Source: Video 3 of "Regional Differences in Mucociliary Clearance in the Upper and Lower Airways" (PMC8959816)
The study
The authors track fluorescent beads on airway surfaces of just-euthanised mice to study MCC, the carrying of mucus and particles by beating cilia, in the nasal cavity (posterior nasopharynx) and the trachea.

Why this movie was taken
It is the example of MCC on the ventral wall of the intact, unopened trachea. An anaesthetised mouse (apparently normal C57BL/6N; genotype is not given for this clip) inhaled aerosolised 200 nm fluorescent beads through the nose for 5 min and was then euthanised. The muscles over the trachea were removed and the beads filmed through the closed ventral wall, usually at 37 °C. Bright signal is bead fluorescence; single beads are too small to resolve, so visible spots are clumps. Single greyscale panel, printed label "MCC on ventral wall of intact trachea", scale bar 500 µm (printed "500uM"). Frame interval, playback speed and which side is toward the head are not stated. About half of the frames are duplicates.

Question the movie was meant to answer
How do beads on the ventral tracheal wall behave over time, and is their behaviour the same across the field?

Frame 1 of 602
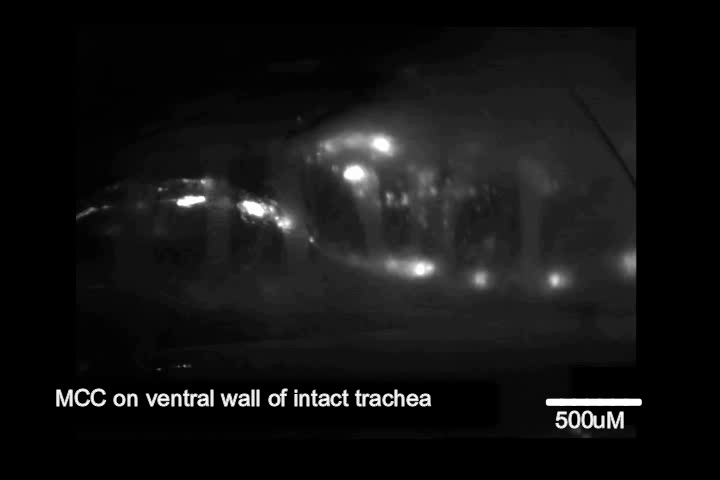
The tracheal lining is a self-cleaning surface. Multiciliated cells, interspersed with club and other secretory cells, beat in a thin periciliary liquid and push the overlying mucus, with anything caught in it, toward the larynx to be swallowed. Cilia run on their own ATP and are known to keep beating for some time after death, so in this just-euthanised mouse clearance can be probed without breathing, cough or blood flow. Leaving the tube closed also spares the surface liquid from drying or being disturbed by cutting.

The inhaled beads are already unevenly distributed. Many sit in compact clumps, probably gathered by mucus, and several clumps line up in a narrow, curving track running mostly along the airway, with finer specks trailing beside them. Fainter specks are scattered over the wall elsewhere, and large areas hold few detectable beads. The faint, regularly spaced crosswise bands, roughly 400 µm apart, probably reflect the cartilage rings; the wall's curvature and thickness blur some clumps, so brightness is a poor guide to bead number.

The track suggests a preferred transport route, but uneven deposition or stalled mucus could look the same. One frame cannot show motion or which way the larynx lies; the test is whether clumps travel, and whether all do.

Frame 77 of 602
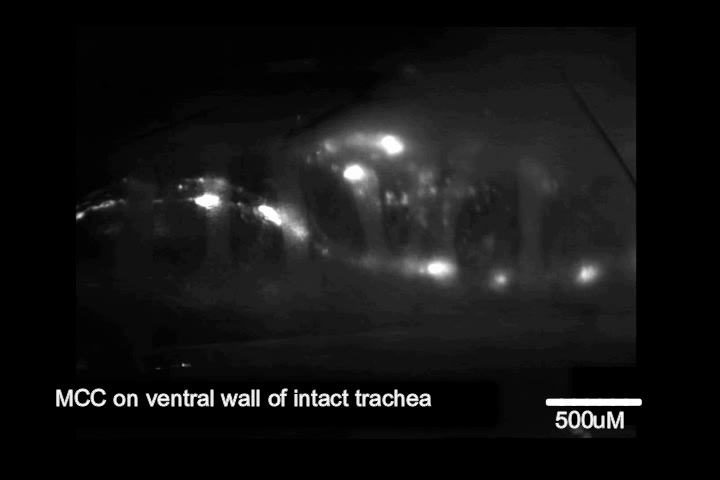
Cilia are still transporting material in this trachea, but only along certain routes. Clumps on the curving track all advance the same way and keep to its bends, while the cartilage-ring bands stay put, so the beads are moving over the wall rather than the tissue drifting. This rules out stalled mucus as the explanation for the track. The shared direction is presumably toward the larynx, though the movie has not established that.

Speeds differ: most track clumps cover about 90-100 µm, the leading one still in view about 160 µm, and a clump on a separate arc about 55 µm. Gaps between the leading clumps widen, so they are not one rigid mucus raft. Local differences in ciliary force or mucus attachment probably set each pace.

Close to that arc, a bright clump and many fine specks do not move. Such neighbours argue against bulk drainage of liquid. The stationary beads may sit over sparsely ciliated or poorly coordinated patches, or be held by adherent mucus; these frames cannot distinguish them.

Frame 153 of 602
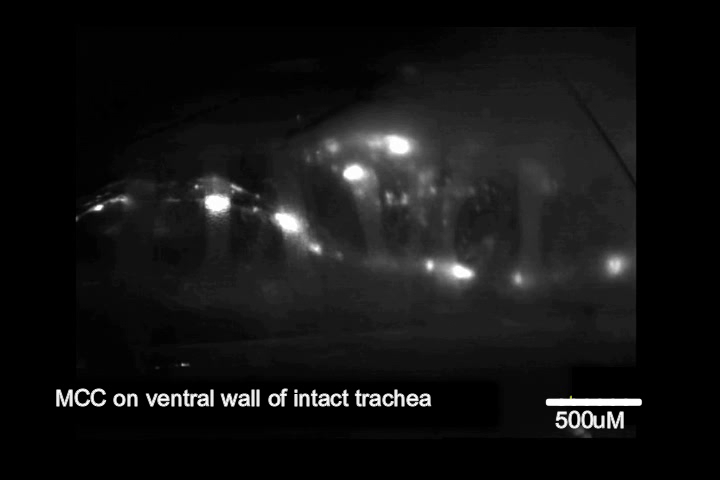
Clearance continues at a steady pace: the leading clump advances by nearly equal steps, about 150 µm in total, so the cilia beneath it show no sign of flagging. Fresh beads keep arriving along the upstream strands, so this route drains wall outside the field.

Pace still varies. The large rear clump covers only about 50-55 µm, and the next ones about 95 and 130 µm. The small clump behind the leader covers about 95 µm, so it falls back from the leader while the larger clump behind closes on it. Transport is therefore not simply faster downstream, nor do gaps always widen. Material is also drawn out: a front fragment pulls ahead of one elongated clump, and a trailing piece separates from another. Unequal ciliary drag on a deformable mucus strand could do this, though loosely joined clumps separating would look similar.

The arc clump creeps about 40 µm, while its bright neighbour and the nearby specks remain fixed, so their arrest was not a brief pause.

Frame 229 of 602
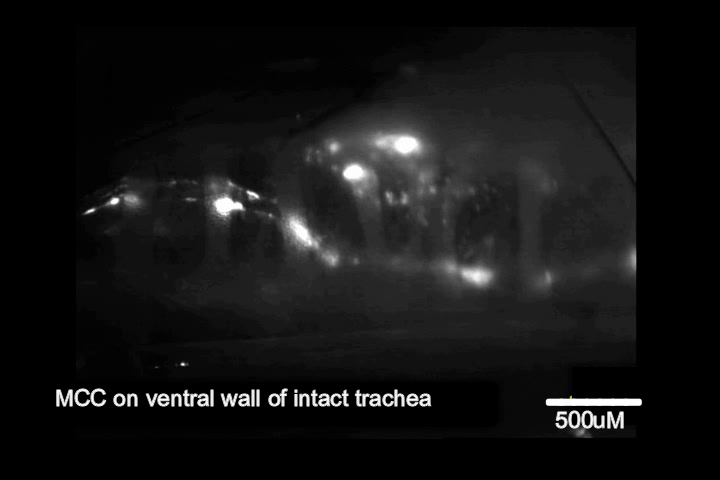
The cilia keep carrying beads along the same track, but a clump's pace is not fixed. The small clump behind the leader now covers roughly 125-150 µm, up from 95, and no longer clearly falls back; the range reflects blur as it passes beneath a cartilage ring. The clump following it slows from roughly 125 to 90-100 µm as it nears the stretch where the small one had been slow. That points to local differences in ciliary drive or surface mucus. The leader is leaving the field.

The large rear clump's main body creeps only about 45-50 µm while fine beads on a strand beside it advance about 95 µm. Mucus tethering or weaker local drive could hold it back. Load is a less likely cause, because in mouse tracheas filmed the same way raft size did not affect pace (PMC6170422). The clump still lies partly beneath a ring whose glow blurs its edges, so the size of its lag is uncertain. Its front extends forward, and the next clump lengthens along the track, as expected if mucus is being stretched, although ring blur contributes there too.

The arc clump again creeps about 40 µm, and its bright neighbour remains arrested.

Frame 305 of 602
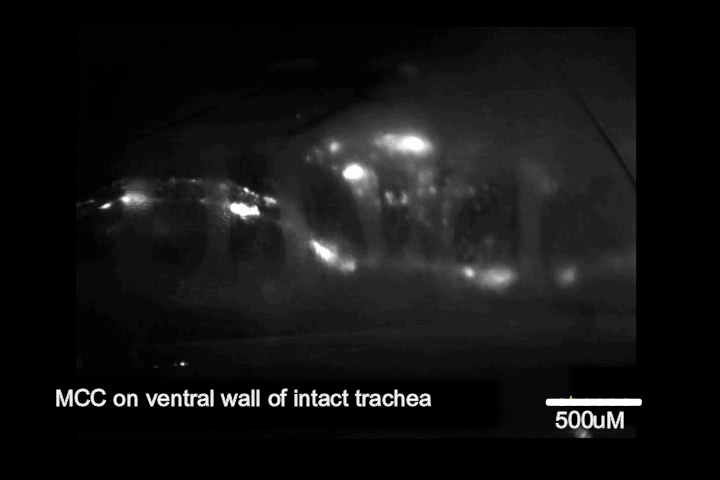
The cilia still move the whole track one way, though its pace remains uneven. The newest arrivals, the strand beads and the front clumps advance about 85-115 µm. Blurred material beneath the most upstream cartilage ring creeps only about 35-70 µm, while the elongated clump's core covers about 150 µm. The clearest change is in the large rear clump, whose main body goes from about 50 to 85-90 µm and now keeps up with the fine beads beside it. It shows little obvious loss of material, so load alone does not explain its earlier lag; it has probably moved onto better-driven epithelium or been freed from a mucus tether. It is also leaving a ring that had blurred its tail, so the release may look sharper than it was.

The elongated clump's core closes on its tip, which covers only about 110 µm, so the clump shortens after its earlier lengthening. Faster cilia behind than ahead could compress the mucus, but emerging from beneath a ring sharpens its tail and exaggerates the core's advance. Farther along, a trailing fragment becomes distinct yet keeps pace with its clump.

On the arc, the front creeps about 45 µm and the rear roughly 15-45 µm, depending on where its hazy edge is drawn. The clump is therefore moving as a whole, perhaps with slight stretching. Its bright neighbour stays put.

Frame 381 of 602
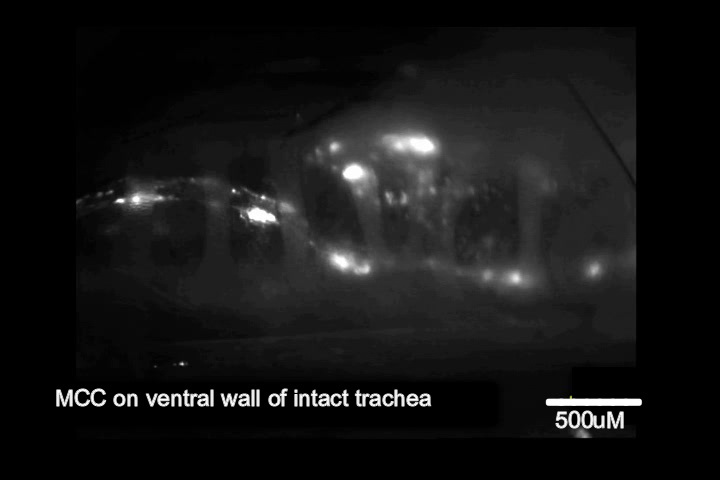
The cilia are still driving the whole track, and the most downstream clump has sped up, covering about 140 µm against about 75-110 µm for most material behind it. The first leader moved at a similar pace near this end of the field, which supports a well-driven stretch of epithelium rather than a property of one clump, though mucus loosening would look similar. At the other end, blurred material beneath the most upstream cartilage ring again creeps only about 20-45 µm, so slow transport may belong to that place. The large rear clump keeps the pace it gained, about 90-95 µm, level with the fine beads on adjacent strands, so its release from slow transport has lasted.

The elongated clump keeps shortening: its core advances about 100-110 µm but its tip only about 75 µm as the track bends. This time its tail had already cleared the cartilage ring, so real compression of the mucus is more likely.

On the arc, the front creeps about 30 µm and the rear about 40 µm, so the clump moves as a whole and its tail is not anchored; slow drive or drag on all of it fits better. Its bright neighbour remains arrested.

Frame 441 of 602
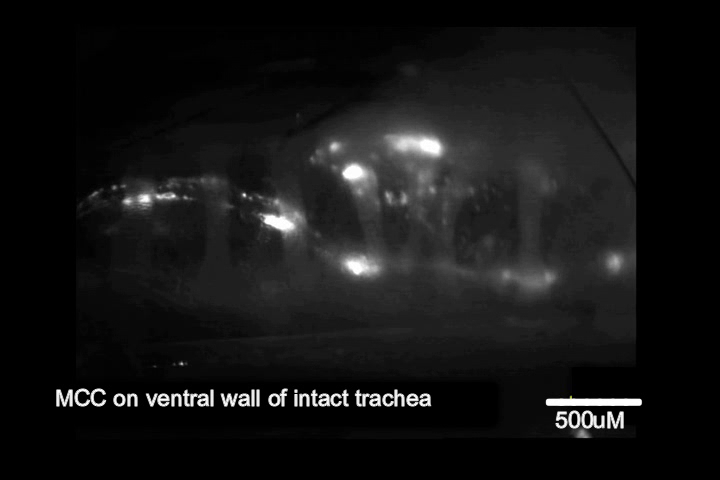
The cilia show no loss of drive: although this interval is about a fifth shorter than the last, the large rear clump covers about 105 µm and the most downstream clump about 115-120 µm. Per frame, the large clump has sped up by roughly 45 percent. It now outpaces fine beads on the adjacent strand, which advance only about 55-65 µm, reversing their earlier ranking. A heavy load is therefore not inherently slow; local ciliary drive or mucus attachment more likely sets pace, even between neighbouring strands. In other mouse tracheas, too, the pace of a bead raft did not depend on its size (PMC6170422).

The elongated clump keeps compacting as its core, advancing about 85-90 µm, closes on a tip moving about 50-70 µm. Its two lobes almost merge, consistent with compressed mucus, though the tip is blurred near a cartilage ring. Farther on, a clump passes beneath the next ring, so its apparent spreading is not reliable evidence of stretching.

On the arc, the front creeps about 30 µm and the rear about 20 µm. That small difference is no good evidence that the tail is tethered. The bright neighbour and the specks between the arc and the track remain arrested.

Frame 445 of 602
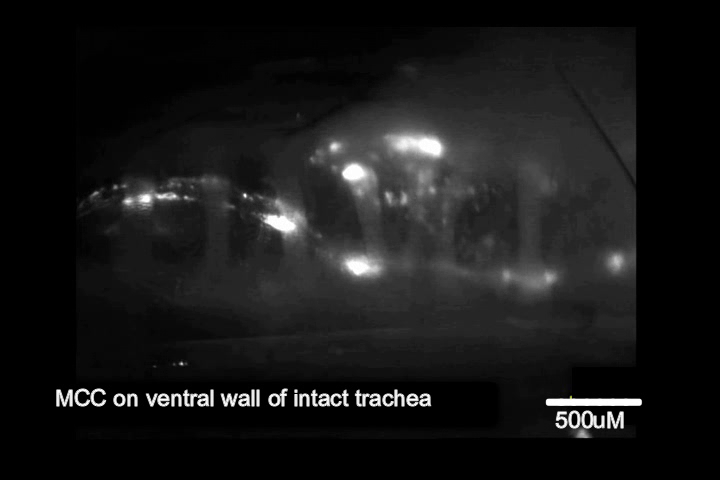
The cilia carry on as before, and this interval is too short to show anything new. The large rear clump and the most downstream clump each edge forward by roughly 10 µm, about what their earlier pace predicts over so few frames, so the drive beneath them has neither stopped nor surged. The elongated clump and the arc clump barely shift, but at their slower rates only a few micrometres would be expected, too little to separate from blur. It therefore cannot settle whether the mucus is still compacting or the arc clump's tail is tethered.

The bright neighbour of the arc and the nearby specks stay in place, though this adds little to their much longer arrest. The slight change in diffuse glow around the clumps appears across stationary tissue too, so it is probably image processing rather than beads spreading or arriving.

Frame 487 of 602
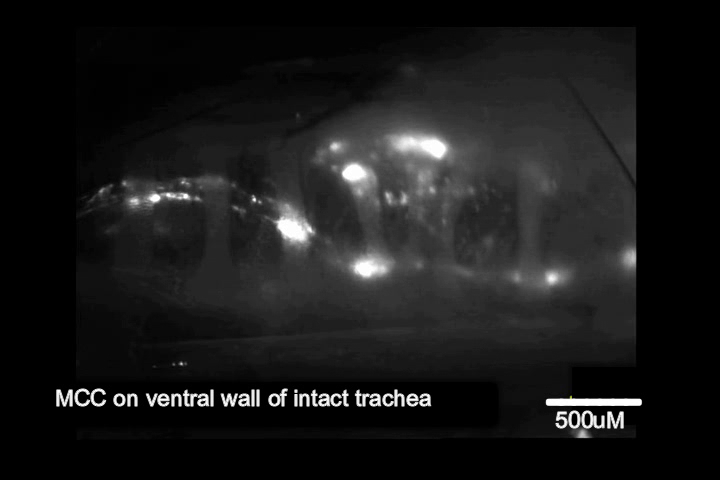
The cilia keep most of the track moving at about its earlier rate per frame. The large rear clump advances about 70 µm, still outpacing nearby fine beads (about 50-55 µm), and the upstream bright clump covers about 45-65 µm. The most downstream clump moves about 75 µm and is leaving the field.

The elongated clump is the exception. Its core and front both advance only about 40-50 µm, so it has stopped shortening, and its core has slowed from about 1.5 to 1 µm per frame. Weaker drive or mucus attachment at this spot could explain both, and would also fit the earlier compaction, in which the tip met the slow stretch before the core did. The clump is crossing a cartilage ring, however, so its edges are less certain.

Farther on, the clump beneath the next ring brightens at the ring's edge while its trailing spot advances about 55 µm. The bright peak barely shifts, but this is probably the clump's body emerging from the ring rather than stalling.

The arc clump creeps about 20-25 µm; its bright neighbour remains arrested.

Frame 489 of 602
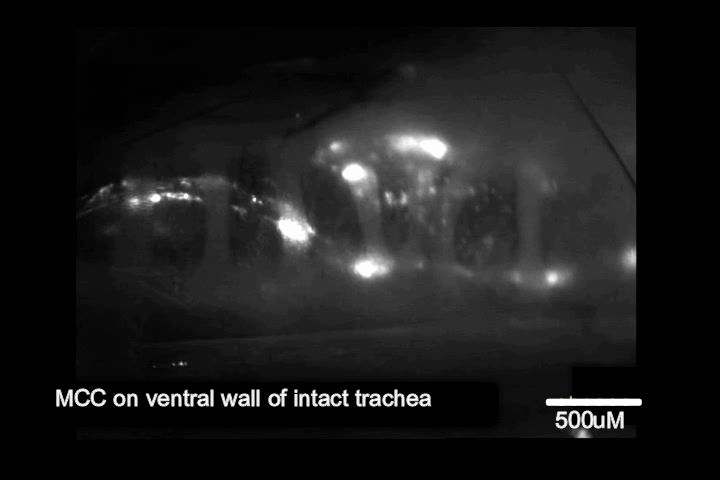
The cilia presumably keep driving the track, but the beads show no clear change over these two frames. At the recent pace, the large rear clump and the upstream bright clump should advance only about 3 µm, too little to separate from blur, so their near-stillness is not evidence that the cilia have stalled. The interval does show that no clump lurched forward or broke apart, so no mucus tether visibly gave way here.

The arc clump, its bright neighbour and the nearby specks also hold position. At the arc clump's slow creep, about 1 µm would be expected, so this interval cannot separate slow transport from true arrest; that distinction still rests on the longer intervals. The slight change in diffuse glow over the cartilage rings and surrounding wall is probably image processing rather than beads spreading.

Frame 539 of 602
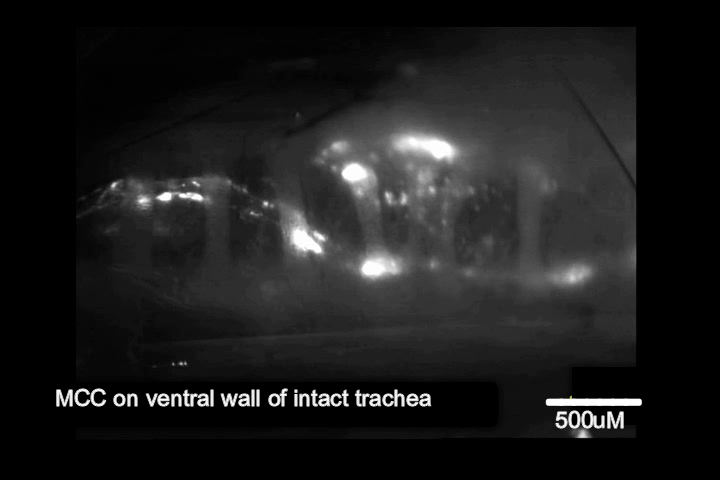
The cilia are still driving the whole track, and the mucus is deforming as it goes. The large rear clump covers about 80-85 µm, close to its previous rate per frame, and its front resolves into two unequal prongs. A small bead cluster on its flank becomes more distinct as the clump leaves the cartilage ring; differing drive across adjacent epithelium could be splitting the mucus, although clearer viewing contributes.

The elongated clump ahead is slower, its core covering only about 35-45 µm and its front about 50 µm, so the large one gains on it. A fine speck just beyond covers about 70 µm, suggesting that clump is locally held back, by weaker drive or mucus attachment. Farther on, the clump beyond the next ring advances roughly 100 µm but loses its sharp peak; spreading and defocus are hard to separate.

The arc clump creeps about 30-40 µm at its front and 15-35 µm at its rear, so its tail is at most loosely held. Behind it, a bead cluster on the arc that had been parked since about frame 153 starts to creep again, by some 10-15 µm, so arrest here can be temporary. The bright neighbour remains arrested: contrasting transport persists side by side.

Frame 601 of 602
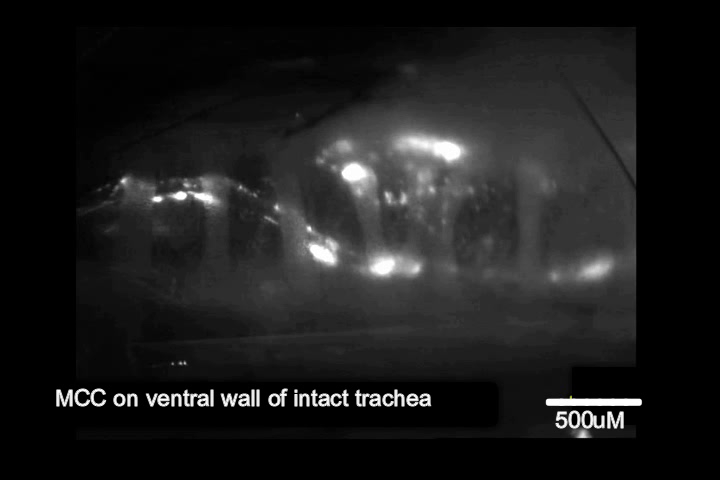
Clearance continues to the end at about its recent pace, so the cilia show no overall decline. The large rear clump advances about 105-115 µm, the most downstream one about 115-125 µm and the upstream clumps about 65-85 µm, while a trailing spot emerges from the last cartilage ring.

Neighbouring beads keep separating. The large clump's flank cluster covers only about 75 µm and slips behind the main body, supporting uneven drive or attachment across adjacent epithelium. Beads on the strand behind draw into a line, as expected if moving mucus is being sheared.

The elongated clump lengthens again: its core moves about 45 µm but its front about 100 µm, leaving a distinct leading spot. Mucus stretching is likely, though sharper viewing between rings contributes.

On the arc, the front creeps about 40 µm and the rear roughly 15-40 µm, so the clump keeps stretching slowly without a fixed tail. The bead cluster behind it, parked for much of the movie, now moves about 30 µm, as if a mucus tether had given way or it had reached active cilia. The bright neighbour and the specks between the arc and the track have not moved relative to the wall: transport here stays strongly patchy, yet some arrested beads can restart.

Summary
Multiciliated cells drive mucus and trapped beads over the tracheal lining, although neither cilia nor mucus is seen directly. The airway is just post-mortem, without breathing or blood flow; in mice filmed the same way, clearance ran equally fast before and after euthanasia (PMC6170422). Times are frame numbers, as the true frame interval is unknown.

At frame 1, bead clumps lie along a curving track. By frame 77 they all advance the same way while cartilage-ring bands stay put, so transport is real; direction toward the larynx is presumed. A clump already at the edge is gone by about frame 77, another leaves around 229 and another around 487, while new beads keep entering upstream. The large rear clump covers about 750 µm by frame 601. It slows to about 50 µm per interval during frames 77-229, partly blurred beneath a cartilage ring, regains its pace by 305, then runs faster still after 381. Other clumps lengthen, shorten and separate, as deformable mucus would under uneven drive or attachment. The arc clump creeps about 300-350 µm overall and stretches slowly. Behind it, a bead cluster parks from about frame 153 to 487, then restarts. A bright neighbour and many fine specks never move. Typical track speed stays at about 1.2-1.4 µm per frame, with no decline.

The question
Beads do not behave alike across the field. Those on the curved track move persistently in one direction, those on the arc move at half that pace or less, and a nearby group stays arrested throughout. Frames 1, 229, 441 and 601 show this best: track clumps pass bend after bend while the bright neighbour holds its place. Pace also changes with time, as the large clump and the restarting cluster show.

The movie answers the descriptive question clearly. It answers the cause only partly: weak cilia, sparse cilia and adherent mucus would look alike. Absolute speed and laryngeal direction remain open. Generality cannot be judged from one clip, though moving rafts beside immobile plaques were also reported in other mice (PMC6170422).

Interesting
First, successive clumps follow the same bends, shifting a few hundred micrometres sideways. Aligned ciliary beating probably fixes the route, though a pre-existing mucus strand could guide it. I am confident of the route, less so of its cause. Test: wash off mucus, add fresh beads, then map beat direction and polarity proteins at the same site.

Second, arrested beads persist roughly 200 µm from the creeping arc clump, yet the parked cluster on the arc restarts. A restart suggests that some arrest is attachment rather than missing cilia. In piglets, mucin from goblet cells is proposed to tether mucus transiently (PMC5596833); whether that applies to mouse trachea is a guess. The permanent arrest and the restart are clear; their causes are not. Test: image beating there, stain for ciliated and secretory cells and mucins, and try a mucolytic.

Third, pace belongs largely to place. Material beneath the most upstream ring is slow all through the movie (about 0.7-1 µm per frame), whereas clumps in the last few hundred micrometres of the track are always fast (about 1.7-1.9). Rings alone do not set pace, because another ring lies over one of the fastest stretches, which itself speeds up with time. Local drive or attachment is plausible, with moderate confidence, since rings also blur clumps. Test: track many clumps across the same sites with mucus labelled, and compare ciliary beating there.

